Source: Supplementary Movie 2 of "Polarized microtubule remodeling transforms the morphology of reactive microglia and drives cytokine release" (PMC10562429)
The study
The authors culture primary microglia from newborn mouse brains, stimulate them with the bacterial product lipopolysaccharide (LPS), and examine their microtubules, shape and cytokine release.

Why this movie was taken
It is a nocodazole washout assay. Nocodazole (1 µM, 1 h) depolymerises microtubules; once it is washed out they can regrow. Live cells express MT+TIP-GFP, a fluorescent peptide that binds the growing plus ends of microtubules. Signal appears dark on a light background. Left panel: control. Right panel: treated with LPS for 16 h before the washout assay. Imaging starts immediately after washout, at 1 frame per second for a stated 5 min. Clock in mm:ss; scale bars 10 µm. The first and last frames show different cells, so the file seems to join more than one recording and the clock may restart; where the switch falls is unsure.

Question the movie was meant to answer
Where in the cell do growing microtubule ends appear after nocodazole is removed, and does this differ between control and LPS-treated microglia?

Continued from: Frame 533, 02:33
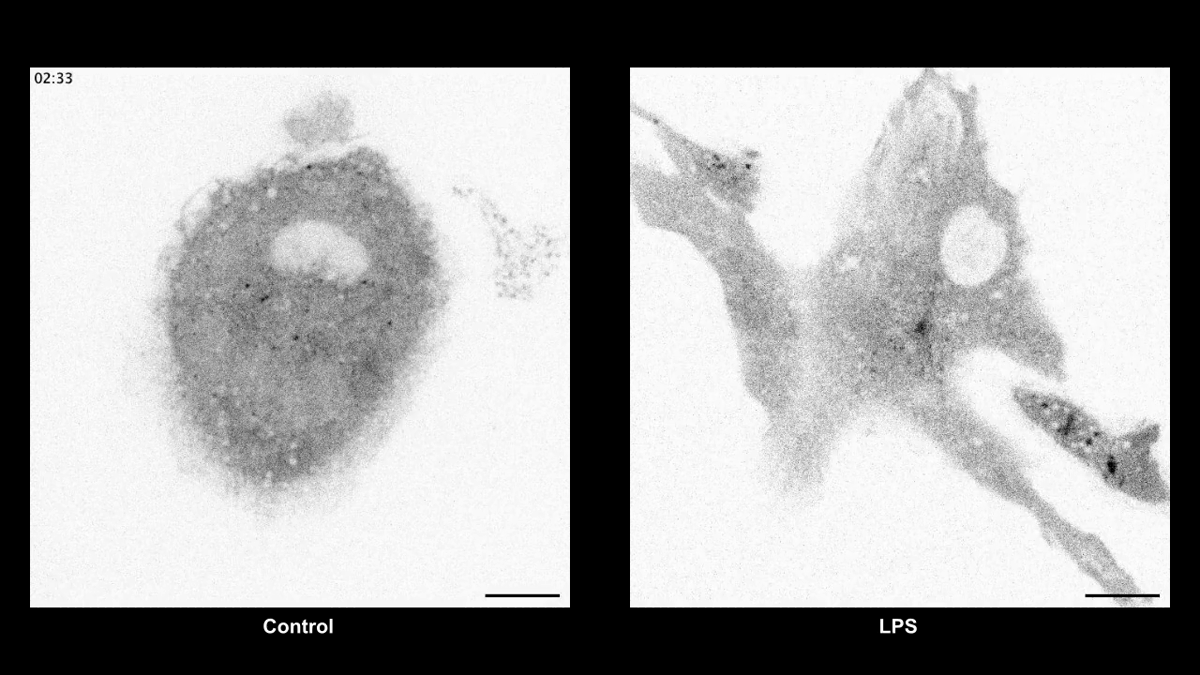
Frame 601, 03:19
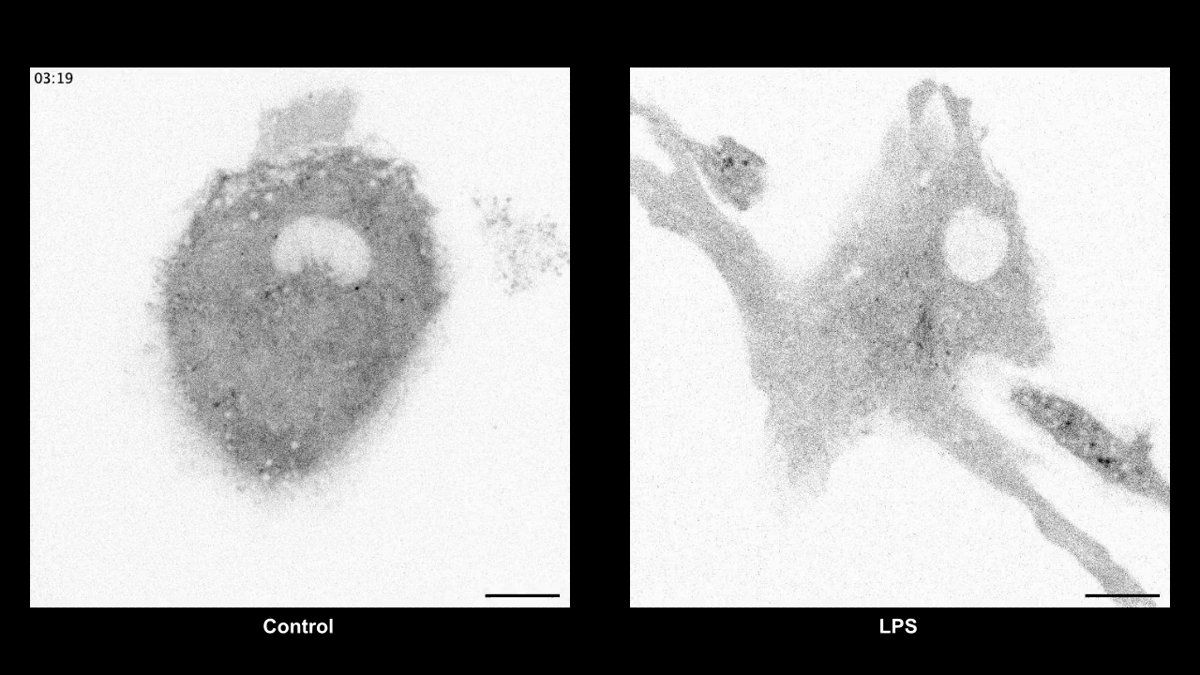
The LPS cell's centrosome-like site is still sending out microtubules, but its growing ends are becoming more spread out and less radial. The MT+TIP-GFP core sharpens again into a star at 02:41–02:50, then loosens into a fan of strings about 6–8 µm long that mostly points away from the round compartment. By 03:19 only faint streaks converge on it. Because the core regained about a third of its contrast, part of its fading at 02:33 was temporary. Clumps in the neighbouring cell brightened slightly at the same time, so a focal shift contributed, though pulsed nucleation remains possible. The present fading is deeper, and could reflect fewer starts, bleaching or focus.

In the control cell, the pale compartment stays bean-shaped, with short strands and puncta in its notch and along the adjoining edge. Similar streaks lay in its cleft at the start, when almost no ends were growing, so they may be cytoplasmic folds and are only weak evidence for a perinuclear start site, centrosome or Golgi. Puncta still come and go near the periphery, so dispersed growth persists. Vesicles and folds accumulate along one margin, consistent with ruffling and macropinocytosis.

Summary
Microtubules regrow from sites that can template them once nocodazole leaves, and MT+TIP-GFP marks their growing plus ends. The movie shows two control/LPS pairs, each ending near 03:19. Single ends ran at about 0.1–0.15 µm/s in control and LPS cells alike, against roughly 0.3 µm/s in this study's nocodazole-free microglia, so growth had not fully recovered.

In both LPS cells, one compact focus present at the start became an aster. In the first, spikes appeared by 00:35 and the front of ends advanced steadily to about 9 µm by 01:42 and 8–10 µm or more by 02:33. In the second, spikes appeared by 00:26, the aster reached 3–4 µm by 00:52 and about 6 µm by 01:43, and its ends later spread to 8–9 µm; a faint side cluster lay about 8 µm away until about 01:17. The bright core then loosened as ends dispersed, probably because elongation overtook new starts; in the second cell it briefly recovered at 02:41–02:50.

Neither control cell built a comparable aster. The first kept a compact, active focus that sent ends outward, plus many scattered puncta present from the first frame. The second lost its focus by 00:26 as puncta multiplied across the cytoplasm, from about 12 to about 32 within 20 s. Cell margins ruffled without visible comets, probably through actin.

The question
Partly answered. In LPS cells, growing ends appeared mainly around one centrosome-like site (first pair 00:51–01:42; second pair 00:52–01:43). In control cells they appeared at scattered cytoplasmic sites as well as a focus. The first control's focus was a real start site: within 8 µm, 78 tracked runs went outward and 12 inward. Beyond 12 µm the bias weakened, with many ends running inward, and in the second control ends appeared throughout the cytoplasm faster than growth from its focus could explain (00:01–00:20). So the difference is of degree: LPS probably shifts nucleation toward the centrosome rather than switching it on. However, there are only two cells per condition, and both controls began with a focus. No marker identifies centrosome or Golgi, tracks were only about 1 µm long so most origins stay unseen, focus drifts, and surviving stubs could explain some distant control ends, especially those present at 00:00.

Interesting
1. A pale compartment, nucleus or vacuole, notches beside the aster in the first LPS cell, and its profile shrinks by about a third between 00:00 and 01:42. Microtubules or motors may push on it. In the second control a cleft is already present at 00:01, before most ends appear, so a notch need not follow regrowth. Moderate confidence in the shape change, low in the cause; label DNA, lamin and tubulin, image in 3D, and inhibit dynein.

2. The second LPS cell's core fades by 02:33, then sharpens at 02:41–02:50. Nucleation may come in pulses, perhaps limited by free tubulin or γ-tubulin activity. Low confidence, because clumps in a neighbouring cell brightened slightly at the same time, which points to some focal shift; count departing comets in fast z-stacks with a centrosomal marker.

3. The first LPS cell's lacy, vacuole-rich margin becomes long folds between 00:00 and 01:42, before comets are seen there. Ruffling and macropinocytosis may need few growing microtubules. Moderate confidence in remodelling, low in independence, since dim comets could be missed; image F-actin and dextran uptake with nocodazole kept on, with and without Arp2/3 inhibition.

